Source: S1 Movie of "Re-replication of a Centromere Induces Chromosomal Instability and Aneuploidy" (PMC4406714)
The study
The authors use budding yeast in which DNA re-replication can be switched on with galactose. They place a re-initiating origin (ARS317) near the centromere of chromosome V (CEN5) and ask whether copying a centromere again affects chromosome segregation.

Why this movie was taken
To follow marked centromeres and the spindle in one live haploid cell after about 3 h of galactose induction, without nocodazole. Three channels of the same field are side by side. Left: tdTomato-tagged Tet repressor, bound to a tet operator array about 2 kb left of CEN5; the repressor has no nuclear localization signal. Centre: GFP-Tub1 (microtubules, spindle). Right: DNA stained with Hoechst 33342. Single fixed Z plane, 100× objective, 30°C, one image set every 6 s for 10 min; the printed clock (apparently min:s) runs 00:06 to 10:06. Left and right channels were bleach-corrected. No scale bar. The exact strain is not stated for this movie.

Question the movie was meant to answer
How do the marked CEN5 spots behave over time, relative to each other and to the spindle and DNA?

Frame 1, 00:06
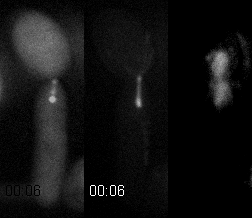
This haploid yeast cell is set up to show how chromosome V attaches to the spindle when its centromere may have been copied twice. Normally CEN5 replicates once per cycle. Cohesin holds the two sisters while their kinetochores each capture, in budding yeast, a single microtubule from opposite poles, and cleavage of cohesin then lets them part. Re-firing ARS317 could add CEN5 copies, and perhaps extra or faulty kinetochores, to this two-sided arrangement.

The cell is in mitosis with a short bipolar spindle: GFP-Tub1 forms one straight bar, brighter at the pole inside the long compartment, with its other pole at the neck. Faint cytoplasmic microtubules run from the poles into both cell bodies. The long compartment is probably a bud that kept growing during a mitotic delay. Hoechst-stained DNA spans the neck in two connected lobes, so the genome has not fully separated; the spindle's length suggests metaphase or early anaphase.

Tet repressor marks one bright CEN5 focus near the inner pole and weaker signal trailing along the spindle to a faint spot near the neck pole. This uneven pattern could mean several copies clustered at one pole, stretched chromatin, or spots outside the focal plane. Unbound repressor, lacking a nuclear localization signal, fills the cytoplasm.

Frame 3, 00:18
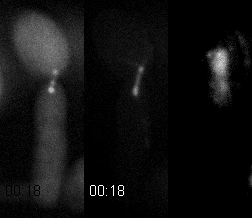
The whole spindle is being pulled, or possibly pushed, through the neck toward the oval cell body, without elongating. In 12 s it travels about a third of its own length and tilts: the pole that was at the neck now lies inside the oval body, yet the distance between poles hardly changes. That is positioning rather than anaphase elongation. In budding yeast, cortical dynein pulling on cytoplasmic microtubules can drive such rapid shuttling, particularly in delayed cells; microtubules pushing on the opposite cortex could contribute. The motor is not visible here.

The CEN5 foci ride along with almost unchanged spacing, which argues that they are held by the spindle. The earlier trailing signal now resolves into a faint middle focus and another near the leading pole, with the brightest still near the trailing pole. Three foci could reflect extra CEN5 copies, although stretched sisters remain possible.

Hoechst signal strengthens in the oval-side lobe and weakens in the other, while the outer edges barely move, so chromatin probably shifts within the nucleus as the spindle moves.

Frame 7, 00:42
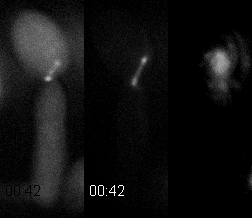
The spindle's slide into the oval body is slowing to a near halt. About half of this interval's travel came in its first 6 s, leaving the leading pole near the lateral cortex and the trailing pole at the neck. The pulling microtubule may have shortened or lost cortical contact, or drag from the nucleus may now balance the force. The spindle lengthens by less than a tenth, within what tilt or focus could produce, so anaphase elongation is still not evident.

The outer CEN5 foci keep riding along, each staying close to its own distance from its pole: the brightest, near the trailing pole, hardly shifts on the spindle, and any inward drift of the leading one is too small to trust. Their spacing rises by less than a tenth by 00:30 and then falls back. What changes is the middle signal, which separates clearly at 00:30 and then blurs back toward the bright focus. Stretched chromatin recoiling as motion slows, or a small focus drift, could explain that.

Some Hoechst-stained DNA remains beyond the trailing pole in the long compartment, so the bulk chromatin lags the spindle and the nucleus probably still spans the neck.

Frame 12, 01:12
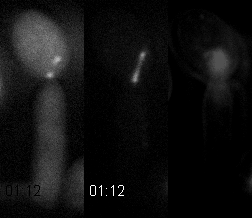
CEN5 is settling into two clear groups on a spindle still at preanaphase-like length. The middle signal fades while the leading focus brightens, mainly by 00:54, and becomes somewhat elongated. The middle copy, or a stretch of chromatin, probably recoiled toward the leading focus, although it may have tilted out of focus. Two foci therefore need not mean two copies: the elongated one could hold more than one.

The spindle lengthens by about a tenth at most, without sustained growth, as it creeps farther into the oval body, led by the leading pole. CEN5 spacing does not grow with it, and both foci stay inside the poles. That fits bioriented centromeres still linked across the spindle by cohesin or tangled DNA, rather than anaphase movement to the poles.

Most Hoechst-stained DNA stays in the oval body, with a tail still through the neck; its dimming and the raised background look like bleaching and its correction, not chromatin loss.

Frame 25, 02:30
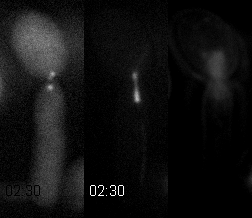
The spindle reverses course, carrying CEN5 back through the neck without entering anaphase. It backs up slowly until about 01:36 and lingers near the neck. After 02:18 it slides about 40% of its length in 12 s, leaving one pole in each compartment at about its original length. A faint cytoplasmic microtubule along the side of the long compartment reaches deeper by 02:00, before this slide begins, so dynein pulling there is a good candidate, though the oval-side microtubule seen during the pause could also push. Reversible shuttling fits a mitotic delay: hydroxyurea-arrested yeast move preanaphase spindles through the neck in the same way, coinciding, where Kar9 is absent, with an astral microtubule sliding along the cortex [PMC6080947].

Two CEN5 foci travel with the spindle. By 01:48 they have drawn together by about a third while both poles are still sharp, so tilt alone is unlikely and linked chromatin probably recoiled. They close further by 02:18, when the oval-side pole blurs and tilt may add to the effect, then partly reseparate. At 02:00–02:06 the oval-side focus briefly doubles. None of this is lasting segregation. One focus now appears near the oval-side pole and the other mid-spindle, but sequential channel capture could offset them during this fast move. The Hoechst lobe in the long compartment gains relative brightness, suggesting that chromatin moves back too.

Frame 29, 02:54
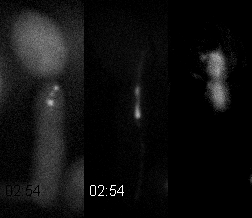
The spindle is now pulled completely into the long compartment as a unit, still without anaphase. It moves another half-length in 24 s, somewhat more slowly toward the end, and its length changes by no more than about a tenth. The leading cytoplasmic microtubule keeps roughly its length while its faint far end moves deeper, which fits dynein sliding it along the cortex better than pulling by a shrinking tip. The trailing microtubule reaches toward the oval body's side, so some pushing remains possible.

The CEN5 foci keep their places, one near the trailing pole and one mid-spindle. Because this persists as motion slows, capture delay is a weaker explanation; the attachment may really be asymmetric, although channel misalignment could contribute. Their spacing widens slightly and faint signal reappears between them, suggesting stretched chromatin or another copy.

Hoechst-stained DNA advances in the long compartment, but a large lobe remains in the oval body, beyond the spindle. Bulk chromatin therefore still lags; the sudden brightening at 02:54 is a contrast change, not DNA gain.

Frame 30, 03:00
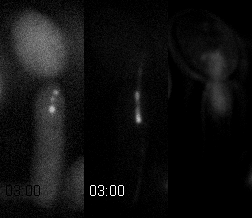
The spindle keeps being drawn deeper into the long compartment, still without anaphase. It advances about a sixth of its length in 6 s at nearly constant length, so the slowing noted at 02:54 did not last. The leading cytoplasmic microtubule stays long, and its faint far end now curves near the distal cortex, consistent with dynein sliding it there. The trailing microtubule still reaches back through the neck with no clear change in length. It seems to be carried along behind the spindle, with nothing to show that it grows against the oval cortex, so a push from the oval body has no direct support.

CEN5 now resolves into three foci, with a faint middle one between the brightest, mid-spindle focus and the one near the trailing pole. The outer spacing widens by roughly a tenth as the foci line up with the spindle, which suggests tension along a linked array. Extra copies or stretched chromatin remain possible, and a small focus change could contribute.

The leading Hoechst lobe edges forward while the oval-side lobe stays put, so bulk chromatin still spans the neck; the dimming is another contrast change.

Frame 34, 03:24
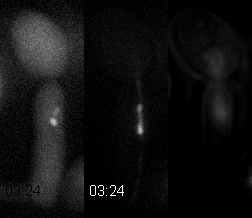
Cortical force keeps drawing the intact spindle into the long compartment, still without anaphase: it travels about a third of its length in 24 s, mostly in the middle of the interval, and its length hardly changes. The leading cytoplasmic microtubule now looks shorter, its faint far end staying near the distal cortex. This weakens my earlier preference for sliding alone: dynein pulling on a shrinking end now fits as well, though the tip may be fading or leaving focus.

The CEN5 array holds its spread until about 03:12, then contracts by about a quarter. The brightest focus keeps its place on the spindle, while the trailing focus moves inward from its pole and blurs together with the middle one. Tension probably relaxed, letting linked chromatin recoil, although tilt or defocus could contribute. Either way, the centromeres are not segregating.

Hoechst-stained DNA near the spindle advances while the oval-side lobe stays behind and the connection at the neck dims, suggesting that the chromatin is being stretched.

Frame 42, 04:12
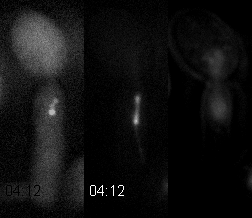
Backward force now overtakes the pull into the long compartment, and the intact spindle retreats toward the neck, still without anaphase. It creeps slightly deeper until about 03:48, then backs up by roughly half its length in 24 s without elongating. The leading cytoplasmic microtubule's visible end withdraws from the distal cortex, losing nearly half its length, and by 04:12 it slants toward the side wall. It probably depolymerized and lost its dynein-rich contact, though some may have left focus. The trailing microtubule also fades, so what draws the spindle back is unclear: recoil of the nucleus and stretched chromatin, or an unseen oval-side microtubule.

The CEN5 array retreats with the spindle. Its outer spacing narrows during the retreat and partly recovers, while a faint middle focus comes and goes. Such fluctuation without net separation supports elastic, linked chromatin, but does not establish copy number.

The leading Hoechst lobe draws back and rounds slightly while the oval-side lobe stays put, consistent with relaxing stretch.

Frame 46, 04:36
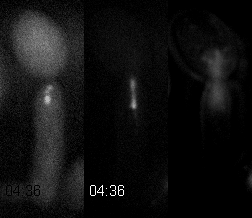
The retreat toward the oval body speeds up, still without anaphase. The spindle creeps until 04:24, then covers nearly half its length in 12 s, fastest at the end, until its oval-side pole reaches the neck. It lengthens by less than a tenth. Simple elastic recoil should slow as it relaxes, so this acceleration suggests a fresh dynein pull from the oval side or loss of a brake. The visible long-compartment microtubule shrinks by about half, probably by depolymerization, which supports lost anchorage. No clear oval-side microtubule is visible to confirm a pull.

The CEN5 array keeps nearly constant outer spacing, with weak signal bridging its foci, so linked chromatin remains likely. The brightest focus shifts from mid-spindle toward the long-compartment pole mainly as motion quickens; sequential channel capture could explain this, so I would not infer changed attachment.

The leading Hoechst lobe withdraws toward the neck, and the connection there looks fuller, consistent with stretched chromatin relaxing.

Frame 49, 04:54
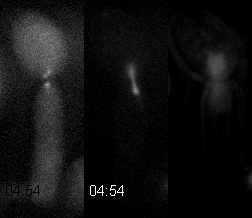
The intact spindle is drawn back across the neck into the oval body, still without anaphase. It travels about half its length in 18 s at a fairly steady pace, tilting slightly while the pole-to-pole distance hardly changes. The long-compartment microtubule fades almost completely by 04:42, so the opposing anchor has probably gone. Steady motion fits an oval-side dynein pull better than fading elastic recoil, but no continuous microtubule is visible there, only a very faint GFP-Tub1 patch near the distal cortex.

The CEN5 array now straddles the neck inside the spindle. Its outer spacing narrows slightly and then recovers, so having foci in both compartments reflects spindle position, not segregation. The brightest focus dims, probably from defocus or tilt, while the leading focus lengthens, perhaps as stretched chromatin or another copy.

The oval-side Hoechst lobe becomes compact and relatively brighter as the other dims, suggesting chromatin returns with the spindle and relaxes.

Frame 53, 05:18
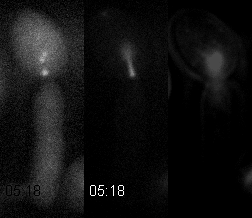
The spindle is drawn completely into the oval body as a unit, then brakes, still without convincing anaphase elongation. It covers about half its length, mostly by 05:12, and slows sharply once its trailing pole reaches the oval side of the neck. Its leading half blurs most at 05:06–05:12 and partly recovers, so it probably swings out of focus. A GFP-Tub1 patch near the distal oval cortex becomes clearer by 05:12; it may be the tip of an otherwise defocused microtubule, modest support for dynein pulling from this side.

Both CEN5 groups now lie in the oval body. The trailing focus brightens again, supporting defocus as the cause of its earlier dimming, and its distance to the trailing pole roughly halves. The leading signal resolves into two close foci and outer spacing widens by about a third, more than the spindle's visible length. Stretching of linked chromatin, extra copies or a changed tilt could each contribute; lasting separation is not shown.

Hoechst signal concentrates in the oval-side lobe while the other fades, suggesting that chromatin follows, leaving a tail through the neck.

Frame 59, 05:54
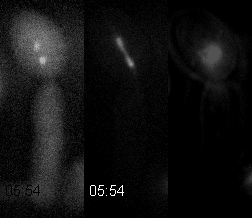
The intact spindle settles inside the oval body and swings toward its distal cortex, still without anaphase. The trailing pole advances mainly in the first 12 s, then creeps while the spindle rotates by roughly 15°. At 05:42 a faint microtubule links the leading pole toward the earlier cortical GFP-Tub1 patch, supporting my guess that this was its tip and that dynein could be reeling the spindle in; afterward it shortens or leaves focus. A faint trailing microtubule also appears at the neck by 05:48.

As the leading half returns to focus, bright pole-proximal segments flank a thinner middle, probably kinetochore microtubules and interpolar overlap. The leading CEN5 pair merges into one focus and the outer spacing relaxes by about 15%. The trailing focus moves inward, leaving the two groups roughly symmetric, each about a quarter-spindle from its pole. That fits linked, bioriented centromeres and makes the earlier widening look transient, though it does not establish copy number.

The Hoechst-stained DNA rounds into one compact mass and the neck tail nearly disappears, so the lagging chromatin has probably caught up.

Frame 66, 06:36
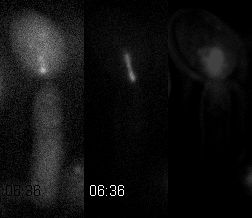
The intact spindle leaves the distal oval cortex and heads back toward the neck, still without anaphase. It hardly moves until 06:06, when its leading half swings out of focus, then travels about half its length, fastest after 06:24, and rotates toward the neck axis. A faint microtubule reaches from the leading pole toward the distal cortex at 06:18 and fades by 06:36. It may have pushed first and then lost its hold, freeing dynein to pull from the long compartment, but the neck-side microtubule is too faint to confirm this.

CEN5 spacing shrinks by almost half by 06:30, far more than spindle length, mainly because the fainter focus draws in toward the brighter one. By 06:36 they partly reseparate, with weak signal bridging them. Centromeres that close up and reopen fit linked, elastic chromatin under changing tension, not segregation, though tilt may exaggerate the closing.

The Hoechst mass follows, elongating toward the neck, so chromatin is again drawn along with the spindle.

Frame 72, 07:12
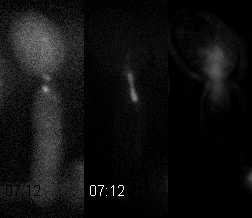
Force toward the long compartment carries the intact spindle through the neck again, still without anaphase. It moves about two-thirds of its length in three phases: a quick step by 06:42, near stalling until 06:54, then a run that gathers speed, with little net length change. By 07:12 the poles straddle the neck, and a very faint GFP-Tub1 streak extends deep into the long compartment. This modestly supports dynein pulling there. A short, faint trailing microtubule also emerges, so a push from the oval side is not excluded.

The CEN5 foci keep roughly constant spacing, so crossing the neck does not segregate them. The bright leading focus stays nearer mid-spindle and the trailing one nearer its pole, even during the stall; capture delay alone therefore explains this asymmetry poorly, though channel offset could contribute. The trailing focus dims and lengthens, probably through defocus, tilt or stretching.

Hoechst-stained DNA pushes a tongue through the neck, most clearly at 07:12, while its rear stays in the oval body, so bulk chromatin again stretches behind the spindle.

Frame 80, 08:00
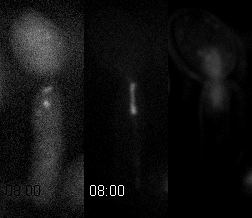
The intact spindle is hauled entirely into the long compartment again, still without convincing anaphase. After a small step by 07:18 it nearly stalls until 07:42 while aligning with the cell axis, then makes most of its further advance by 07:54. Its length grows by less than a tenth, if at all, within what tilt could produce. A cytoplasmic microtubule now runs from the leading pole almost to the distal cortex, having grown or entered focus; that strengthens the case for dynein sliding it there. The oval-side microtubule becomes faint and oblique, making a push less likely.

CEN5 spacing holds during the stall, widens by roughly 40% with the run, then partly relaxes. The trailing signal elongates obliquely, as stretched chromatin or two close copies could. Linked centromeres under renewed tension remain plausible. A faint, intermittent Tet-repressor spot beyond the leading pole could be a cytoplasmic aggregate; it does not establish a detached CEN5.

Hoechst-stained DNA shifts into the leading lobe, leaving two comparable lobes still joined through the neck, so bulk chromatin lags but remains connected.

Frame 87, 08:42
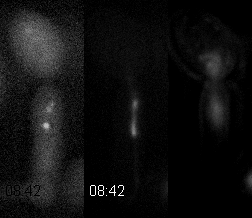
Force toward the long compartment keeps drawing the spindle deeper, accelerating from 08:30 until it has covered about two-thirds of its length. It also lengthens gradually, by roughly 10–20%. This is the steadiest growth so far, but too small, and too open to tilt, to call anaphase. The leading cytoplasmic microtubule still reaches near the distal cortex as its pole approaches, so its visible part shortens, and dynein pulling on a shrinking end fits well. The trailing microtubule extends faintly into the oval body until 08:36; if anchored there, it could resist and help stretch the spindle.

CEN5 spacing widens by about 40% by 08:12, before most of this travel, then plateaus as the spindle lengthens. Linked centromeres under tension, not continuing segregation, remain plausible. The trailing signal turns toward the spindle axis and looks like two close foci by 08:42, as extra copies or stretched chromatin could.

The leading Hoechst lobe elongates while the oval-side lobe stays put and their neck connection dims, suggesting renewed chromatin stretching.

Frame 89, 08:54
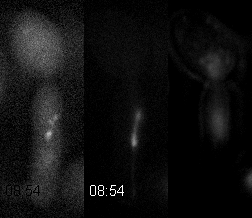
Dynein sliding the leading microtubule along the cortex probably keeps pulling the intact spindle deeper. It moves about a quarter of its length in 12 s, at a fairly steady or slightly rising pace, while the visible microtubule stays about as long and its far end moves deeper. Over this interval, sliding therefore fits better than the shrinking-end pull I favored at 08:42. The spindle stops lengthening, perhaps shortening slightly, so anaphase has not followed the earlier growth.

The trailing microtubule fades and the trailing pole swings sideways, suggesting loss of an oval-side restraint, though defocus could hide it. CEN5 outer spacing falls by 15–20%, about equally in each 6 s step, as the trailing pair gains on the bright focus; by 08:54, weak signal nearly bridges them. Linked chromatin recoiling as tension eases fits this, with some contribution from tilt.

The leading Hoechst lobe advances with the spindle while the other stays near the neck, joined by dim signal, so bulk chromatin stretches farther even as the CEN5 array relaxes.

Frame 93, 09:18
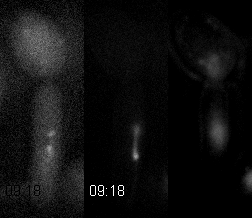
The cortical pull, probably still dynein, carries the intact spindle farther toward the distal end of the long compartment, again without anaphase. It advances about a third of its length in 24 s, slowing in the last 6 s, while pole-to-pole length falls by up to a tenth, mostly within what tilt could produce. The leading cytoplasmic microtubule's visible part shortens and fades as its pole nears the distal cortex. That shifts the balance back from sliding alone toward pulling on a shrinking end, though loss of focus remains possible.

CEN5 spacing first widens again by up to a fifth by 09:06, while the spindle still advances, then drops by about a quarter between 09:12 and 09:18 as the drive slows: the two trailing foci merge into one compact focus that draws closer to the other, now dimmer group. Linked chromatin stretching and recoiling fits this. The trailing pair, like earlier ones, therefore need not be two separate copies.

The leading Hoechst lobe follows the spindle while the oval-side lobe stays at the neck with only dim signal between, so bulk chromatin stays divided and probably stretched.

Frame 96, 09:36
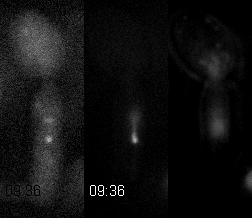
The pull toward the distal cortex gives way, and the intact spindle backs toward the neck, still without anaphase. The distal pole hesitates until 09:24, jumps back by 09:30, then slows, retreating about half a spindle length in all. The distal-side cytoplasmic microtubule persists only as a faint streak, so its anchorage has probably weakened. Recoil of stretched chromatin and nucleus, or an oval-side dynein pull, could drive the return; no clear neck-side microtubule decides between them. The neck-side spindle half blurs, probably swinging out of focus.

CEN5 spacing widens by about a quarter, reversing the contraction at 09:18, with faint signal between the foci. The brighter focus now nearly coincides with the distal pole. The array shifts backward relative to the spindle as direction reverses, as at 04:36, so drag on chromatin or sequential channel capture could contribute; this is not proof of segregation to that pole.

The Hoechst lobe beside the spindle withdraws while the oval-side lobe stays, and their connection fills in, consistent with bulk chromatin relaxing.

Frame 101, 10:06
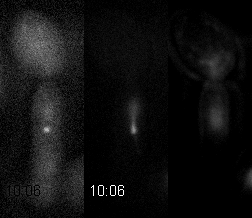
The long compartment loses more of its hold on the intact spindle, which drifts toward the neck without anaphase. The spindle hesitates until 09:48, then retreats about a quarter of its length by 10:06, more slowly than before. The distal cytoplasmic microtubule's visible part shortens to a stub slanting toward the side wall, as at 04:12, probably through depolymerization and lost cortical contact. The slow pace fits recoil of stretched chromatin, but a weak oval-side pull is not excluded.

The bright CEN5 focus stays near the distal pole. The other becomes a faint haze, at roughly unchanged spacing while it can be followed. The neck-side half of the spindle is blurred too, so this focus has probably tilted out of the plane rather than been lost or merged. The leading Hoechst lobe withdraws slightly, while the oval-side lobe stays.

Over ten minutes, the CEN5 foci spread, close up and travel with a shuttling spindle whose length rises by at most about a fifth and falls back, without lasting segregation. That fits linked, bioriented centromeres in a mitotic delay, but a single plane cannot establish copy number.

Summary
In budding yeast, single microtubules attach to kinetochores from opposite poles. Cohesin resists their pull, while cytoplasmic microtubules position the whole spindle. Here, a bipolar, preanaphase-like spindle shuttled for ten minutes without sustained elongation; its clearest lengthening, by nearly a fifth at 08:00–08:48, fell back. It entered the oval body by 00:42, its trailing pole still at the neck, recrossed to the long compartment by 02:54, and returned to the oval body by 05:18. It crossed again by 08:00, approached the distal cortex by 09:18, then backed toward the neck by 10:06. Long cytoplasmic microtubules often led toward the long compartment, so dynein pulling is a probable driver; retreats often accompanied their shortening or fading.

The CEN5 foci travelled with the spindle while their spacing varied more than twofold, far more in proportion than spindle length, as elastic, linked chromatin under changing tension would. Hoechst-stained DNA followed more loosely. It usually spanned the neck, gathered into one mass at 05:54, and was split into two lobes again by 10:06. No anaphase occurred, consistent with a mitotic delay.

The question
The movie answers this partly. CEN5 foci remain spindle-associated and move relative to one another without lasting separation. Spacing falls by about a third by 01:48 with both poles sharp, so tilt alone is an unlikely cause. It nearly halves between 05:54 and 06:30, widens after 08:00, narrows by 09:18 and widens again by 09:36. When foci straddle the neck at 04:54, the spindle does too, so this is positioning, not segregation. DNA follows loosely, often leaving a lobe behind.

Three foci at 00:18–00:30 and 02:54–03:00, and close pairs at 05:18 and 08:42, are compatible with re-replicated CEN5, but merging permits stretched sisters. One focal plane, sequential channels and no kinetochore marker leave copy number, attachment and eventual missegregation unresolved; 10:06 shows how easily a focus is lost.

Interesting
First, the CEN5 groups usually look unequal. The long-compartment-side focus is mostly compact and bright, whereas the oval-side group often elongates or doubles (02:54, 04:54, 08:00), sometimes obliquely to the spindle. The brightness order briefly reverses at 01:48–01:54. This could mean unequal copy number or one stretched sister. Confidence is moderate for the asymmetry, low for its cause. Fast Z stacks with a kinetochore marker, compared with cells whose ARS317 cannot re-initiate, would test it.

Second, the spindle repeatedly reverses across the neck. Competing cortical pulls could cause this during delay; in hydroxyurea-arrested cells lacking Kar9, such crossings coincide with an astral microtubule sliding along the cortex [PMC6080947]. Shuttling therefore need not be specific to re-replication. Confidence is high for shuttling, moderate for dynein. Deleting DYN1 or NUM1, while imaging Dyn1 and microtubule tips, would test the mechanism; a delayed control without re-replication would test specificity.

Third, an oval-side DNA lobe stays behind when the spindle enters the long compartment (02:54, 10:06). The nucleus may be stretched, or some chromatin tethered or tangled. Confidence is moderate for the lag, low for its cause. Nuclear-envelope, rDNA and chromosome-arm markers could distinguish these.

